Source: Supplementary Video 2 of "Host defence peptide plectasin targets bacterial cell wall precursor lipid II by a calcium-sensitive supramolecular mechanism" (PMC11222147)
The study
The authors ask how plectasin, a fungal host defence peptide already known to bind the bacterial cell wall precursor lipid II, acts on membranes. They use solid-state NMR, binding and activity assays, and high-speed atomic force microscopy (HS-AFM).

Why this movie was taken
It is one of a set of HS-AFM recordings comparing plectasin on membranes with and without calcium. No cells are present. The sample is a supported bilayer of the zwitterionic lipid DOPC with 1% lipid II on mica, in buffer with 1 mM Ca2+, after addition of 1 µM plectasin. There is no fluorescent marker: a tapping tip scans the surface and the image maps its topography; in the usual AFM colour scale, brighter means higher (the scale is not given here). Single panel. The printed clock counts seconds from plectasin addition and runs from 300 to 865 s, at 0.2 frames per second (one frame per 5 s). Scale bar 100 nm.

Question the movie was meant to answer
What, if anything, happens to the surface of a lipid II-containing DOPC membrane over time after plectasin is added in the presence of calcium?

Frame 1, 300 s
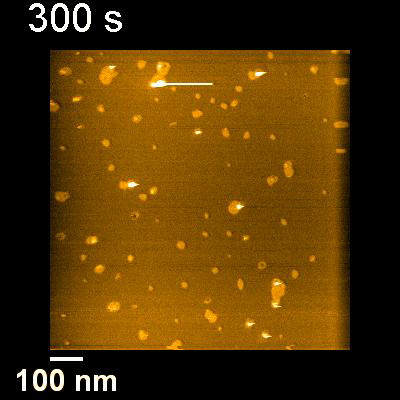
The system is a model of the outer surface of a bacterial membrane: a fluid bilayer of zwitterionic DOPC in which about one lipid in a hundred is lipid II, the carrier that brings peptidoglycan building blocks across the membrane. Earlier work showed that plectasin, a small fungal defensin, binds lipid II around its pyrophosphate and sugar-peptide headgroup, withholding it from cell wall synthesis. The experiment asks whether bound complexes stay dispersed or gather into larger structures when calcium is present.

Five minutes after plectasin addition, the membrane already carries dozens of separate raised islands, mostly about 15–40 nm across, with a few approaching 100 nm. A single plectasin molecule spans only a few nanometres, so if these are plectasin–lipid II assemblies, each contains many copies. Lobed outlines on larger islands suggest that smaller ones may have joined, and a few small ones look ring-like, with lower centres. Very tall spots on or beside some islands could be stacked aggregates or adsorbed vesicles; their sideways tails come from the tip losing contact.

Between islands the bilayer looks continuous, without large holes. Topography cannot identify the material, and without a frame before addition, pre-existing lipid patches remain possible.

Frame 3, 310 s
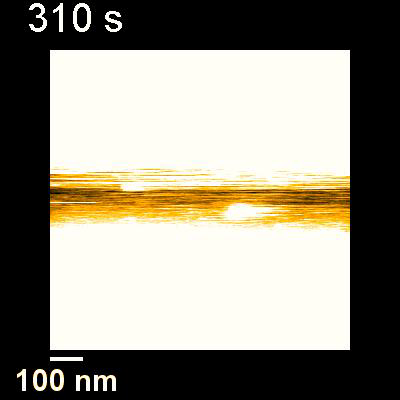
The plectasin-treated membrane shows no real reorganisation over these 10 s. At 305 s almost every island keeps its place relative to its neighbours, apart from a small shift shared by all of them, and none clearly joins or splits. Individual lipids in fluid DOPC typically diffuse over micrometres in that time, so the islands behave as large, slow bodies, probably many molecules held together or pinned by contact with mica. A few of the very tall caps shrink or vanish while the flatter island beneath stays, as on the large lobed island; this suggests loosely held material, or uneven tip tracking, on a steadier base.

At 310 s the height signal saturates in bands along the scan lines, a loss of tip or height control rather than peptide flooding the membrane. In the readable strip, two tall spots lie where two capped islands stood before, so those probably survive; the rest of the membrane cannot be judged.

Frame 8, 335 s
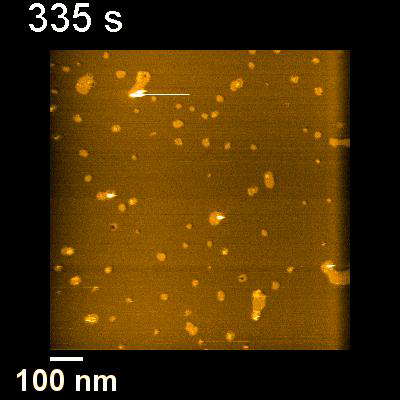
The plectasin-treated membrane comes through the unreadable interval in the same general state: dozens of separate islands, mostly 15–40 nm, on a bilayer still without obvious holes. The whole pattern seen at 305 s returns with its spacing intact, displaced about 55 nm in one direction, and the two capped islands glimpsed at 310 s move with it. That is drift of the whole sample at about 10 nm per scan rather than islands diffusing through the lipid, and it supports the earlier reading that they survived. Brief joining or splitting during the gap cannot be ruled out, but island number and covered area are unchanged.

Most islands now resolve as low plateaus of similar height, as expected if plectasin–lipid II complexes assemble sideways in a thin layer. Only a few carry tall caps, so the tall material is probably secondary. A couple of small islands still have lower centres, perhaps incompletely filled clusters. The islands occupy about 6% of the surface, which is plausible if scarce lipid II limits their growth, although topography cannot prove this.

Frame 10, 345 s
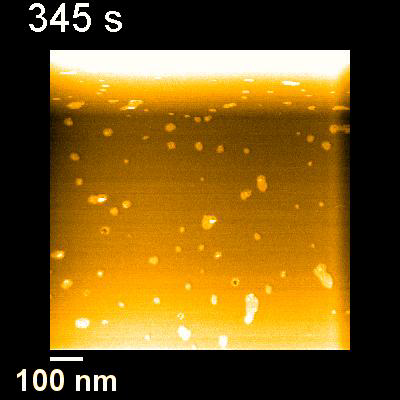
The plectasin-treated membrane holds its arrangement: islands readable throughout the 10 s keep their neighbours while sharing a drift of about 25 nm, and none clearly joins, splits or grows. Assembly into these clusters has therefore slowed or paused on this timescale, or adds too few molecules to see. The overall brightening and squeezed upper edge reflect unstable height tracking, not a thickening membrane.

The large island near the membrane's lateral scan edge loses its tall cap within 5 s, yet its two-lobed plateau remains, again suggesting weakly held material on a firmer base. Its bent tail at 335 s was probably scan-edge distortion rather than a real shape.

Two small ring-like islands keep their low centres through successive scans, so these are probably real structures. The centres look as low as the surrounding bilayer, or slightly lower. They could enclose plain DOPC or a tiny membrane defect, though tip undershoot could exaggerate their depth.

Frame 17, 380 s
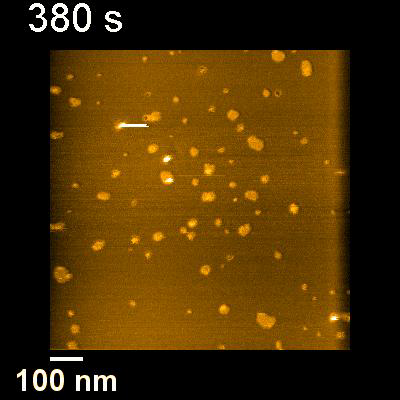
The plectasin-treated membrane still carries discrete clusters, and most of the changed pattern comes from viewing different patches rather than from reassembly. Between 345 and 350 s all islands move about 390 nm together while keeping their spacing; the scanned area shifts again by roughly 740 nm before 365 s and partly back, by about 265 nm, before 380 s. Free diffusion would have scrambled these neighbours. The readable scan at 365 s links the two views: an elongated island and the group beside it near one edge of the 355 s field reappear at the opposite edge, and about thirty islands seen at 365 s return at 380 s in the same arrangement. Their widths agree to within about 3 nm, so the clusters neither grow nor break up measurably in this interval.

The newly viewed membrane has the same organisation: dozens of low plateaus, mostly 15–40 nm and the largest about 55 nm, covering about 6% of a surface with no obvious holes. Clustering is therefore not peculiar to one patch, as expected if plectasin–lipid II complexes nucleate at many sites. Several ring-like islands appear here too, so low centres are a recurring form, perhaps incomplete clusters enclosing DOPC.

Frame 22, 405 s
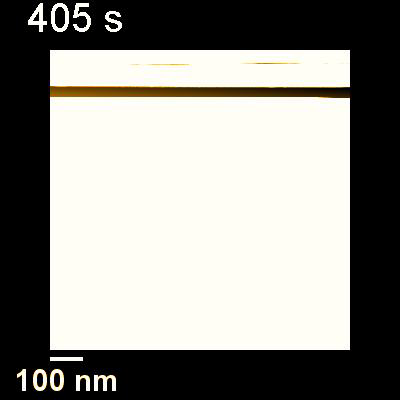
The plectasin-treated membrane keeps its larger clusters stable from 380 to 400 s, while some of the smallest change form. Neighbours share about 30 nm of drift, and none of the clear plateaus joins, splits or measurably grows; islands appearing at the scan edge drift in from outside. A filled plateau touching a low-centred lobe stays a distinct pair for 20 s. Liquid droplets this small would probably fuse and round up, so the assemblies are probably cohesive and solid-like, or pinned to the mica.

By contrast, several small islands alternate between filled, speckled and ring-like outlines, and one near the large oval plateau turns from filled to low-centred by 385 s. Some low centres are therefore not fixed, refining my earlier reading. Small clusters may exchange plectasin–lipid II complexes or be disturbed by the tip. One tall cap disappears by 385 s, leaving its plateau intact.

At 405 s height tracking saturates, so this frame cannot show whether the clusters or bilayer changed.

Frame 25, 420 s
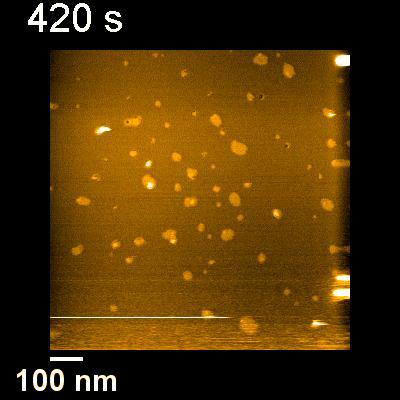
The plectasin-treated membrane comes out of the saturated scan with one real change: three adjacent clusters near the lower centre, each about 25–30 nm wide and separate at 400 s, are joined into a single lobed plateau. They already look joined in the noisy 410 and 415 s scans, so they fused within about 10 s while height tracking was lost. Their close spacing favours fusion on contact, although an unstable tip may have pushed them together. Elsewhere, readable islands hold nearly the same arrangement at 420 s, without other clear joining, splitting or growth, so even poor tip control does not sweep them aside. That favours cohesive assemblies held firmly in the bilayer or pinned to the mica. Plateaus remain mostly 15–40 nm, the largest about 50 nm.

Tall material on two islands looks broad and streaked at 415 s but compact at 420 s, reflecting recovered tracking rather than lost peptide. A few small islands now have centres lower than the surrounding bilayer, including one beside a small plateau. A tiny bilayer defect rimmed by raised material would look like this, but tip undershoot remains possible at this size. With so few, they do not show that plectasin generally perforates the membrane.

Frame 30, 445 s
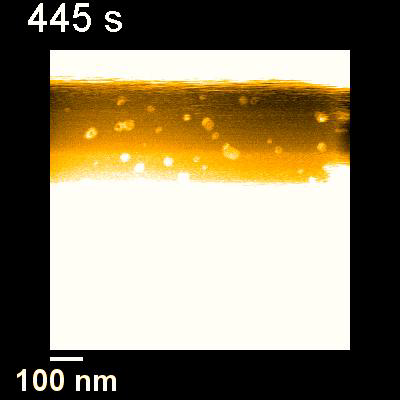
The plectasin-treated membrane relaxes its newly fused cluster and sheds loosely held material from others. The three-lobed plateau fills its notches between 425 and 440 s and becomes one compact body about 47 nm wide, close to what the summed area of its three parts predicts. The assemblies can therefore flow or repack over some tens of seconds, without obvious gain of material. The isolated island with a bright, streaked cap loses most of it by 430 s and is a low plateau by 435 s, and two tall deposits at the lateral scan edge leave small plateaus. The tip may remove weakly adsorbed peptide or vesicles, or the material may detach by itself. A tall spot appearing on another small island at 440 s suggests that deposits can also arrive.

The other clusters share about 30 nm of drift. Many look more ragged by 435 s, but their widths stay within about 1–2 nm of those at 400 s, so they are not yet growing. The deep-centred ring beside a small plateau persists through 440 s, supporting a real, stable structure.

At 445 s tracking fails and island outlines brighten generally, so most new ring shapes there are unreliable. A small low-centred bump on the large smooth plateau could be new material.

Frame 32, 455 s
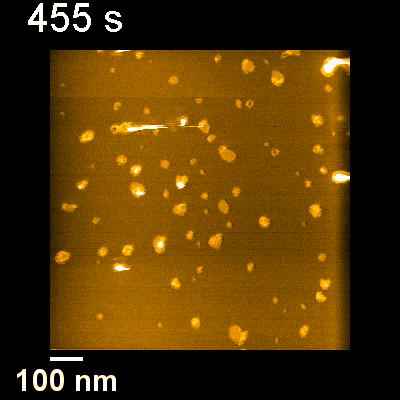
The plectasin-treated membrane begins to gain raised material during another loss of height tracking. At 450 s almost nothing can be read, but islands visible at 445 s return at 455 s in the same arrangement, sharing about 15 nm of drift. Several are wider than at 440 s: one goes from about 39 to 46 nm, another from 24 to 28 nm. The large smooth plateau now carries a rougher, low-centred lobe that was at most a faint bump at 440 s. Smooth islands nearby keep their widths, so a blunter tip does not explain the change. Plectasin–lipid II complexes are probably being added at the margins of some clusters.

Several outlines that looked ring-like at 445 s are filled again, so most of those rings came from poor tracking; the new lobe was real. The deep-centred ring beside a small plateau persists, which strengthens the case for a real structure.

Tall material now streaks from the paired island, which had none at 445 s, and caps several other islands. Loose peptide or vesicles may have been deposited or dragged there by the tip. Its arrival together with the first widening raises the possibility that this material feeds growth, though the timing alone does not prove it.

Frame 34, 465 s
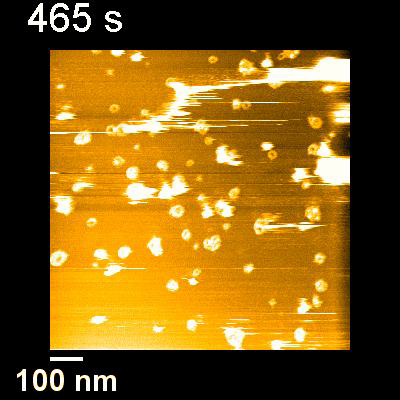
The plectasin-treated membrane keeps widening some clusters while tall material appears on several islands. By 460 s, clusters that were 34, 31 and 42 nm at 440 s measure about 41, 38 and 52 nm, although small smooth islands in the same scan keep their widths. The growth is therefore selective, as expected if complexes join the edges of some assemblies and not others. At least three formerly low islands also carry bright, streaked caps. Neighbouring plateaus stay low and well resolved, so general loss of tracking does not easily explain these caps; loose peptide or vesicles may be landing on the clusters, or the tip may be moving deposits between them.

At 465 s tracking deteriorates. A long bright trail joins distant islands, probably debris dragged by the tip rather than a fibre, and outlines and rings in this one scan exaggerate the real growth. Islands still readable share only about 15 nm of drift, without demonstrable joining or splitting.

The large lobe that was smooth at 455 s looks rougher, with a brighter rim, at 460 s, so smooth versus speckled texture in a single scan is weak evidence for the different molecular packing I suggested earlier.

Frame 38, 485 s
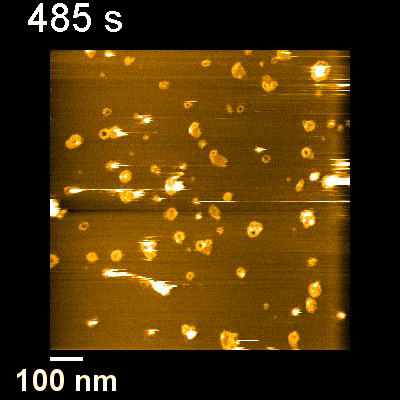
The plectasin-treated membrane enlarges and opens several clusters while elongated deposits pass over them. A cluster about 34 nm wide at 440 s is near 50 nm at 480–485 s and has a low centre, and a plateau that was 39 nm has gained a ring-like lobe and spans about 53 nm. Unobscured small islands nearby keep their size, so this is selective growth, not only poor tracking. The new material gathers around low centres, perhaps plectasin–lipid II assembling at the rim of a local defect in the bilayer.

At 475 s a sloping strand links two islands about 170 nm apart that were separate at 470 s, and it keeps its course through 485 s. The trail from 465 s also leaves a shorter strand through 480 s, reduced to separate patches by 485 s, one of them a new bright island beside an existing small one. I dismissed that trail too readily: strands this repeatable probably include real material, perhaps peptide aggregate or lipid tethered between islands. The tip may have drawn it out, so it does not show that plectasin spontaneously forms fibres.

Tall deposits spread over a group of central clusters at 470–480 s and largely clear by 485 s. Readable islands share about 25 nm of drift, again favouring a firm base under mobile material.

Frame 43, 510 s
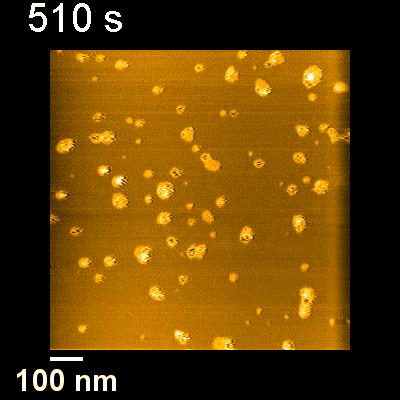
The plectasin-treated membrane sheds most of its loose, tall material and reveals larger clusters beneath it. With the deposits gone, several clusters stay wider than at 440 s (39 to about 51 nm, 34 to about 48 nm, 31 to about 46 nm), while smooth islands remain at 20, 22 and 38 nm. Low raised material now covers about 10% of the patch that was about 7% covered at 440 s. The growth is therefore lasting and selective. It coincided with the burst of loose material, which may have supplied peptide, but cause is not shown.

The sloping strand is gone by 490 s, exposing a small capped island and a low plateau where its ends lay; it was probably weakly attached aggregate or lipid. The bright patch left by the trail stays as a new island beside its small neighbour. The large oval island keeps a tall centre throughout, so some upper material is held more firmly, perhaps as a second layer.

Clusters share about 30 nm of drift. Two stacked islands near the lateral edge appear joined by 505 s, but their centres stay equally far apart, so they may be bridged rather than fully fused.

The deep-centred ring keeps a dark centre at 490 s, which shallows through 505 s and partly returns by 510 s. Its depth varies, so a permanent bilayer hole is not established.

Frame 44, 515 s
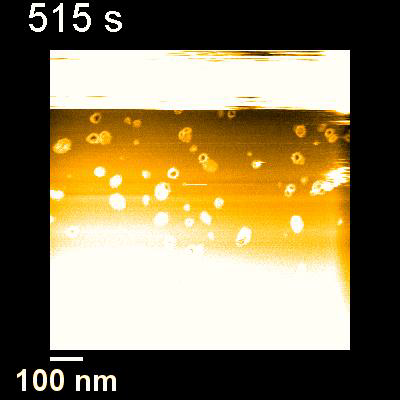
The plectasin-treated membrane keeps its clusters in place through another loss of height control. In the strip still readable at 515 s, islands hold their 510 s arrangement within about 10 nm, and none clearly joins or splits. The saturated bands say nothing about the membrane, and the whitened islands beside them reflect the rising baseline, not added peptide.

The speckle inside many islands at 510 s has largely gone in the upper part of this strip, so it was probably tip oscillation. Several small clusters now show clean rings, while the plateau touching one of them stays smooth and filled in the same scan lines. That contrast hints at real differences between clusters, such as a rim of plectasin–lipid II around enclosed DOPC, but poor tracking has produced false rings before.

Tall material has appeared beside the large island near the lateral scan edge, and a small low-centred island has gained a streaked cap. Loose peptide or vesicles may have landed there or been dragged by the tip.

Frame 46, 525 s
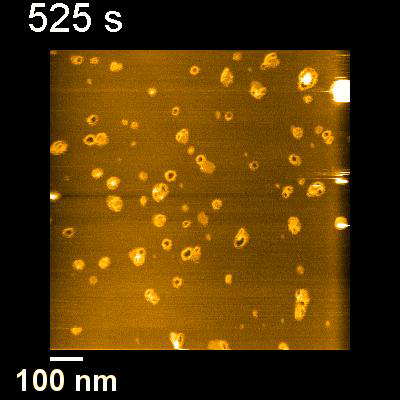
The plectasin-treated membrane keeps its clusters in place as height tracking recovers, and again sheds material from above them. Neighbouring islands share only about 10 nm of drift, without clear joining, splitting or growth. The streaked cap on the small low-centred island persists at 520 s, then clears by 525 s to expose a ring. The deposit beside the large island near the lateral scan edge shrinks and clears over the same interval, leaving an oval plateau. The two stacked islands still show a waist, so they look touching rather than fused.

Several ring centres persist from 515 to 525 s and now look lower than the surrounding bilayer, while smooth plateaus in the same scan lines stay filled. This strengthens the case that some rings are real, perhaps plectasin–lipid II rims around a thinned or defective patch of bilayer, and makes my 515 s suggestion of enclosed flat DOPC less satisfactory. Tip undershoot could still exaggerate their depth, and nothing here shows that they cross the membrane.

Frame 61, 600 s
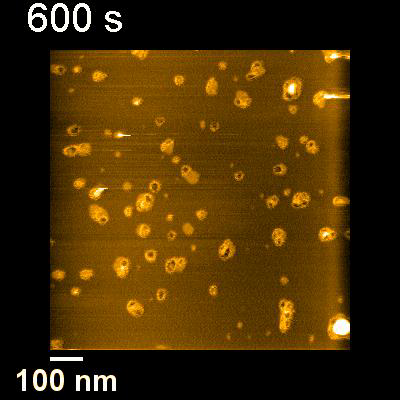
The plectasin-treated membrane goes on enlarging selected clusters over these 75 s. Neighbours share about 55–60 nm of drift, and raised material rises from about 10 to 11.5% of the surface. Several ring-like or rough clusters widen by about 5–7 nm (one from 56 to 61 nm, another from 48 to 55 nm, a third from 37 to 42 nm), whereas smooth islands of 37, 22 and 18 nm stay the same. Tip broadening would affect them all, so complexes are probably joining some clusters and not others. Faint spots near 10 nm persist beside large plateaus, so exchange of plectasin–lipid II complexes between clusters is probably slow. The smooth plateau and attached ring remain distinct, and the stacked pair keeps its spacing despite blurring outlines.

One rounded island left of the central group shows how growth proceeds: from about 550 s it extends at one margin as a low-centred lobe, still present at 600 s, so new material may first surround a gap.

Several rings keep low centres throughout, supporting real structures, but one near the upper edge fills while a small lower island opens, so ring and filled forms are not fixed classes.

The huge deposit at the lateral edge shrinks after 560 s, exposing a plateau, while an island drifting in below becomes capped. Loose material therefore still comes and goes above steadier clusters.

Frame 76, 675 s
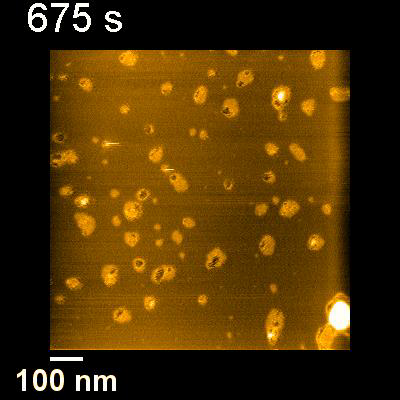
The plectasin-treated membrane now fills low-centred clusters and merges adjacent ones. Near the lateral scan edge, a small spot and its ring-like neighbour, in contact but distinct to 620 s, form one elongated plateau by 625 s, and the neighbour's low centre fills in the same scan. The stacked pair I called touching rather than fused becomes a single oval without a clear waist by 675 s, so neighbours in contact do coarsen. These merged plateaus stay elongated, unlike the three-cluster body that compacted by 440 s, so relaxation probably varies with packing or pinning.

The extended island left of the central group closes its low-centred lobe by 640 s and stays filled, as does a small central ring by 650 s. Added plectasin–lipid II complexes could fill such gaps, making some rings intermediates, although others keep low centres. Growth continues as well: raised material goes from about 11.5 to 12.5% of the surface, and several clusters widen by another 5–8 nm while smooth islands barely change.

Separated clusters share about 45 nm of drift without converging. The huge edge deposit clears from its original plateau by 675 s, while another capped island has drifted in above it.

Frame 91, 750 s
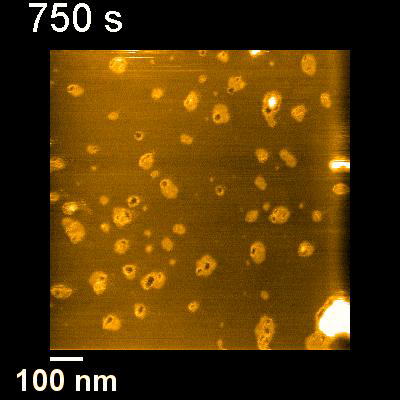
The plectasin-treated membrane continues local coarsening by clusters growing into contact. Two small islands in the upper centre have widened since 600 s, from about 22 and 25 nm to 25 and 31 nm, while their centres stayed about 33–36 nm apart. That closes the bilayer gap to a few nanometres; they touch at 680 s and form one slightly elongated island by 690 s. The capped oval island, just touching its small neighbour at 675 s, takes it in as a tapering tail by 690 s. Another close pair nearer the opposite edge probably also merges. Pairs about 50 nm apart remain separate while sharing roughly 30 nm of drift, so merging needs near-contact rather than long-range movement. Total covered area stays near 12.5%, so overall growth has slowed.

Remodelling of the centres runs both ways: a small ring in the right half fills by 690 s and stays filled, whereas a cluster in the lower left that had closed by 675 s opens from about 700 s and remains a ring to 750 s. My earlier idea of rings as incomplete intermediates is therefore too simple. Plectasin–lipid II complexes may shift between rim and centre, or the tip may remove central material; neither case establishes a membrane pore.

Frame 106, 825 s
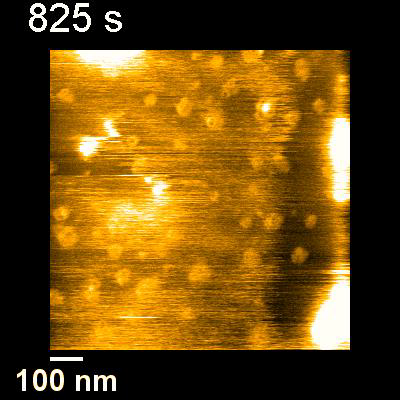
The plectasin-treated membrane pauses its coarsening: through 810 s the readable clusters keep their neighbours, share only about 25 nm of drift, and show no clear new fusion. The elongated plateau in the right half and the tail on the capped oval island do not round up over this minute, which again suggests cohesive, slowly relaxing assemblies. Several low-centred clusters, including the small ring in the right half and the large one left of the oval plateau, also stay open to 810 s, so some rings are long-lived.

The main change is in the loose material. The lateral-edge deposit clears by 775 s, exposing a low plateau, then returns by 800 s. From 790 s, small islands in the upper left gain streaked caps, several still bright at 825 s. Peptide aggregates or vesicles probably stick to the clusters more readily than to bare DOPC, or the tip drags them there.

At 825 s unstable tracking blurs the membrane, so rings that look filled, and the overall brightening, show neither repair nor new binding.

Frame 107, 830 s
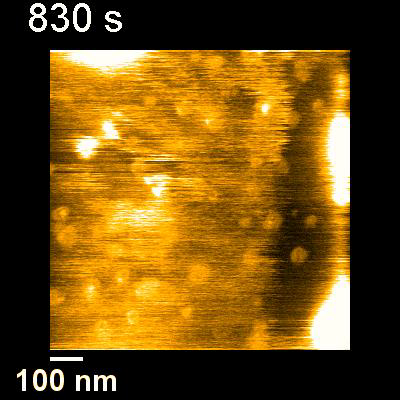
The plectasin-treated membrane shows no resolvable reorganisation in these 5 s. Clusters that remain readable, especially the small group beside the lateral-edge deposits, keep their spacing and drift by no more than about 5 nm, with no fusion, splitting or loss. Many islands in the upper half fade into the streaky background, but this is worsening height tracking, not plectasin–lipid II clusters dissolving. The dark band beside the edge deposits probably reflects a baseline shift from that tall material rather than a thinned bilayer.

The loose upper material also stays put: the capped islands in the upper left and centre keep their positions, so these deposits are held for at least several seconds even under an unstable tip. The diffuse raised haze below the central cap persists too, perhaps soft material the tip disturbs, though tracking error could produce it. Pinpoint bright spots on a few other clusters appear in this one poor scan, too little to claim new binding.

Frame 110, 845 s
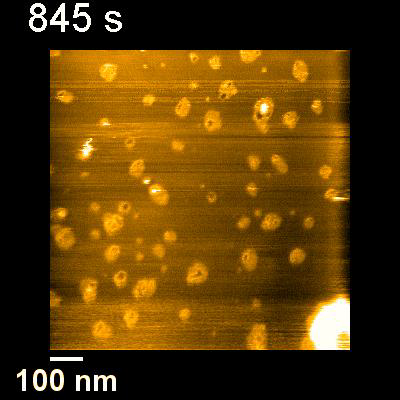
The plectasin-treated membrane emerges from two almost unreadable scans with its clusters intact and the loose material above them largely cleared. Islands readable at 830 s return at 845 s with the same spacing and only about 5 nm of drift, without clear fusion or loss, so those that seemed to fade were hidden by poor tracking.

The deposits clear in sequence: the one along the upper edge has shrunk by 840 s and leaves a low plateau by 845 s, while the tall one at the lateral edge persists through 840 s and then goes, exposing small islands. The tip probably removed this weakly held aggregate or lipid, though it may have detached by itself. A large lower deposit and smaller caps remain.

The haze I thought might be soft material leaves only separate clusters and flat bilayer, making tracking error likelier. The capped oval keeps its tail, and several clusters still have low centres, consistent with slowly relaxing plectasin–lipid II assemblies.

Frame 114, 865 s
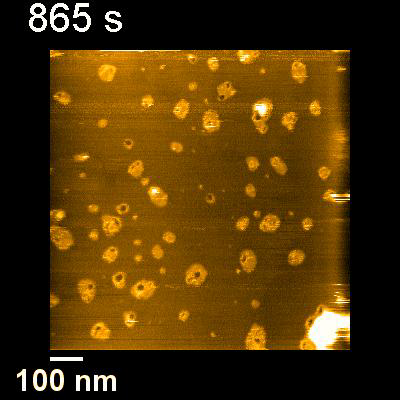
The plectasin-treated membrane ends the recording as a continuous bilayer studded with discrete clusters, still shedding loose material from above them. The irregular deposit in the upper left collapses by 850 s and leaves a small, low island, while its neighbour beside the central capped oval loses its cap. The large edge deposit also contracts by 850 s, uncovering ring-like islands at its flank. These clusters survive losing their overlying material, so it is probably weakly held aggregate or lipid.

Clusters share only about 5 nm of drift, with no clear fusion among readable islands. Two larger clusters in the lower left show low centres again from 850 s; both had them before tracking failed, so better tracking reveals existing gaps rather than new openings, and neither shows a pore.

Overall, the movie supports long-lived assemblies that grow and merge rather than general bilayer disruption. In the patch followed from 380 s, raised material about doubles, from about 7 to 13% of the surface, with the fastest increase between 440 and 490 s; some clusters nearly double in width while smooth ones hardly change. Most were already present in that patch at 380 s. The patch scanned at 300 s was a different one, with similar islands, and calcium's role needs the calcium-free comparison.

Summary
Plectasin binds lipid II, the cell wall precursor carrier, here present as 1% of a fluid DOPC bilayer. At 300 s the membrane already carries dozens of low islands, mostly 15–40 nm wide and covering about 6% of it, probably plectasin–lipid II assemblies of many molecules. The scanned area shifts between 345 and 380 s, but overlapping scans show the same islands with unchanged sizes. Islands then keep their neighbours while drifting together, which suggests cohesive assemblies or pinning to the mica. Sizes stay constant to about 440 s. Between 440 and 490 s, as loose tall material spreads over the field, many clusters widen quickly, and growth then continues more slowly. In a patch followed throughout, coverage goes from about 7% (440 s) to 10% (500 s), 12.5% (675 s) and 13% (865 s). Growth is selective: ring-like or rough clusters enlarge strongly (38 to 70 nm, 32 to 68 nm), whereas several smooth ones barely change (37 to 41 nm), which argues against tip broadening. Touching clusters merge, first three at once between 400 and 420 s, later by 625, 675 and 680–690 s. Some centres fill or open. The bilayer between clusters stays continuous; saturated scans such as 405 s carry no information.

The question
Partly answered. With calcium and plectasin present, this membrane carries discrete, long-lived raised clusters whose covered area about doubles between 440 and 865 s, by growth of existing clusters plus local merging, without general breakdown of the bilayer. The movie cannot show how they first formed, because it starts five minutes after addition and has no pre-addition scan. Height alone does not identify plectasin or lipid II, or exclude pre-existing lipid patches. Nor does this movie alone reveal whether calcium matters. In the companion recordings without calcium, or with calcium plus EDTA, a raised layer also spreads, there inward from bilayer edges, so raised layers do not require free calcium. Later work from the same group describes carpet-like plectasin–lipid II assemblies at both low and high calcium, more ordered with calcium (PMC13139365); molecular order is not resolved here. Controls without plectasin and without lipid II are still needed.

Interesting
1. Growth gathers around low centres, some below the surrounding bilayer in many scans, and new ring-like lobes form on older plateaus. In the companion recordings the raised layer starts at bilayer edges, so these rings may be assemblies growing from small membrane defects; that is a guess. The rings are fairly certain, their depth is not. Calibrated height profiles in both scan directions at lower force, plus dye-leakage assays on vesicles, would test this.

2. Touching clusters merge, but relax differently: the three-cluster body compacts within about 30 s, while later pairs stay elongated for minutes. This suggests differences in packing or mica pinning. Merging is fairly certain; the cause is not. Cushioned bilayers, photobleaching recovery of labelled plectasin and lipid II, and high-resolution imaging of packing would separate these.

3. Tall material often sits on clusters, sometimes as strands (475–485 s), then leaves; one deposit left a new island of about 30 nm beside an old one. Its arrival coincides with the fastest growth, so it may deliver peptide, or the tip may drive both. Varying force and scan rate, rinsing away free peptide and imaging two-colour labels would help.

